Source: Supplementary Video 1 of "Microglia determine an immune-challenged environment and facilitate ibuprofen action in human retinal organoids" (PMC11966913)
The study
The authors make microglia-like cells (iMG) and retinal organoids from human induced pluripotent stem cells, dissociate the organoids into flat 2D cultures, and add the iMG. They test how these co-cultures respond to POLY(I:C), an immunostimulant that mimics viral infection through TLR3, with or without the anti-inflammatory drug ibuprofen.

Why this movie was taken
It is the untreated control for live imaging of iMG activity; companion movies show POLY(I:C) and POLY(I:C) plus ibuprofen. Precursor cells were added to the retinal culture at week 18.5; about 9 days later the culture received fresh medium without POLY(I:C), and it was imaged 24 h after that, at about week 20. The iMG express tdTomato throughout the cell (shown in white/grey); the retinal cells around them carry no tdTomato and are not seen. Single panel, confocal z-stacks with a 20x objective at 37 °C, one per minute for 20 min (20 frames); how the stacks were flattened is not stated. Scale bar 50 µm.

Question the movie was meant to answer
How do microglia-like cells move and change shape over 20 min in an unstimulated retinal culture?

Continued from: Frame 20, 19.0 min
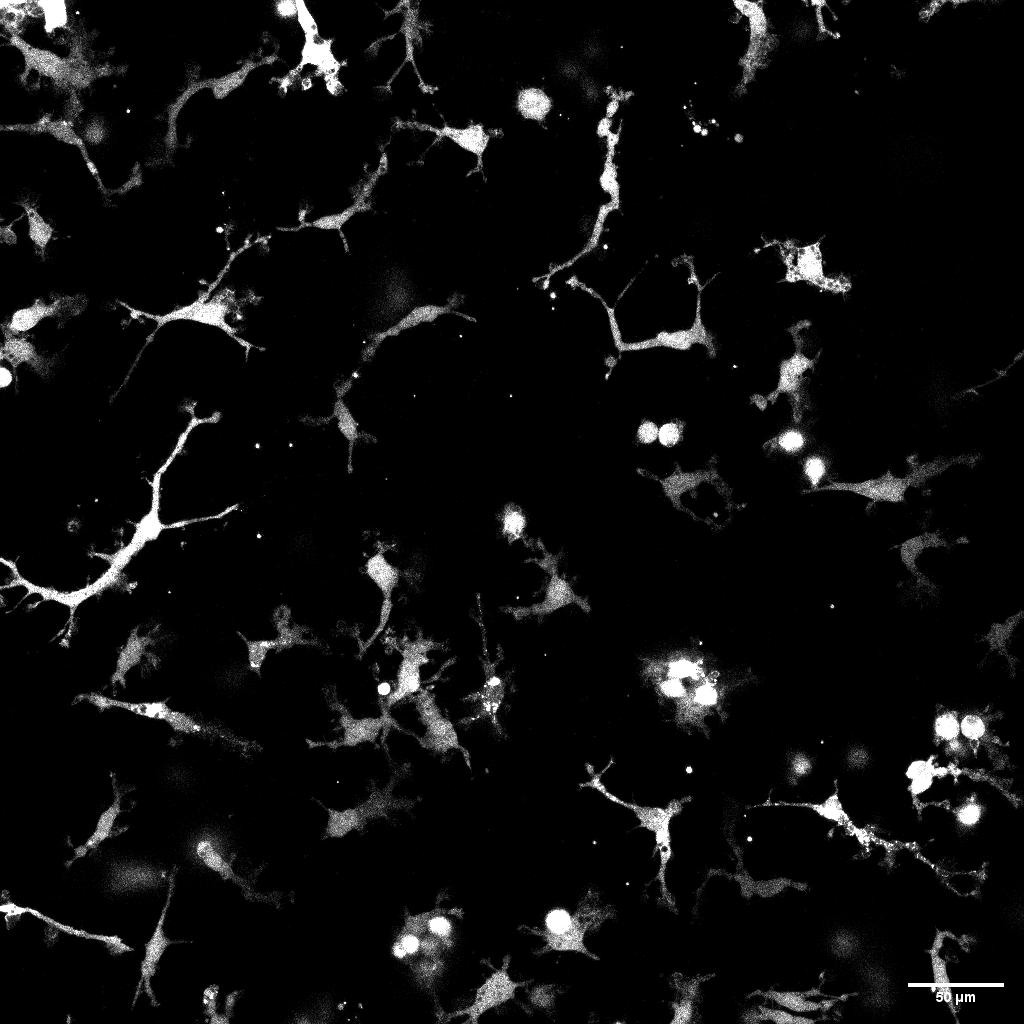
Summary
The iMG act as resident immune cells of the retinal culture. Without a stimulus they continually reshape their arms, probably by local actin assembly balanced against actomyosin contraction. At 0 min most are branched, alongside compact and spherical cells. By 3 min nearly all have remodelled their tips while most bodies shift little, and arms of the same cell lengthen and withdraw independently.

A minority travel. At least four branched or elongated cells carry their bodies roughly 35–55 µm in 19 min, about 2–3 µm per minute; the one below the lone sphere goes furthest, drawing in its rear arm. One compact cell moves about 15 µm between 9 and 12 min, apparently crosses a branched neighbour at 15–18 min, and tapers along its arm by 19 min. Rounding is often reversible: clustered cells become smooth spheres at 6 min, frill around 15 min, form at least five spheres at 18 min and partly merge at 19 min. The first sphere of the row of three has a dim process from the start, empties into a broad sheet at 7–12 min and becomes a branched cell. Apparent arm contacts form and part within minutes. No completed engulfment is evident.

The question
Unstimulated iMG mostly survey in place: about two thirds of the bodies that could be followed end within 10 µm of their start, while arms extend, retract, fan out and switch direction within minutes. The large branched cells in the upper left show this at 0, 6, 12 and 19 min. Some branched and compact cells crawl instead, and some switch between frilled, round and spread forms (6, 7–12 and 15–19 min). Activity barely runs down. Resting microglia in mouse retinal explants keep invariant soma positions over shorter recordings (PMC3026789), so the crawling minority is notable; immaturity or the flat culture may explain it.

The movie answers the question clearly for branched cells but only partly for compact ones, because one-minute intervals, flattened depth and focus changes leave some identities uncertain. Effects of POLY(I:C) or ibuprofen cannot be judged here.

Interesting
Bright compact bodies repeatedly sit on dim, branched iMG; one such pair, near the lower edge, lasts all 19 min. This could be adhesion, stacking or stalled uptake. The association is clear, its meaning is not. Two-colour mixtures of iMG, undisplayed z-sections and a phagosome-acidification dye could separate these.

Some spheres become frilled, and one spreads into a branched cell as its bright rounded body disappears, so roundness is not a reliable sign of death. I am confident of that spreading and fairly confident of reversible rounding in the clusters, where focus may contribute. A membrane dye, a caspase or viability reporter, and myosin or Rho-kinase inhibition could test viability and the role of cortical tension.

The cell that spread then curves two arms around a dark gap 20–25 µm wide, nearly closing the ring by 18 min. It may be wrapping an unlabelled retinal cell, or the arms may simply cross. Elsewhere, round voids about 3 µm wide persist in the arms of two other branched cells and are probably vacuoles or phagosomes. The ring and voids are clear, their contents unknown. Labelled retinal cells, a pH-sensitive cargo dye and longer imaging would help.

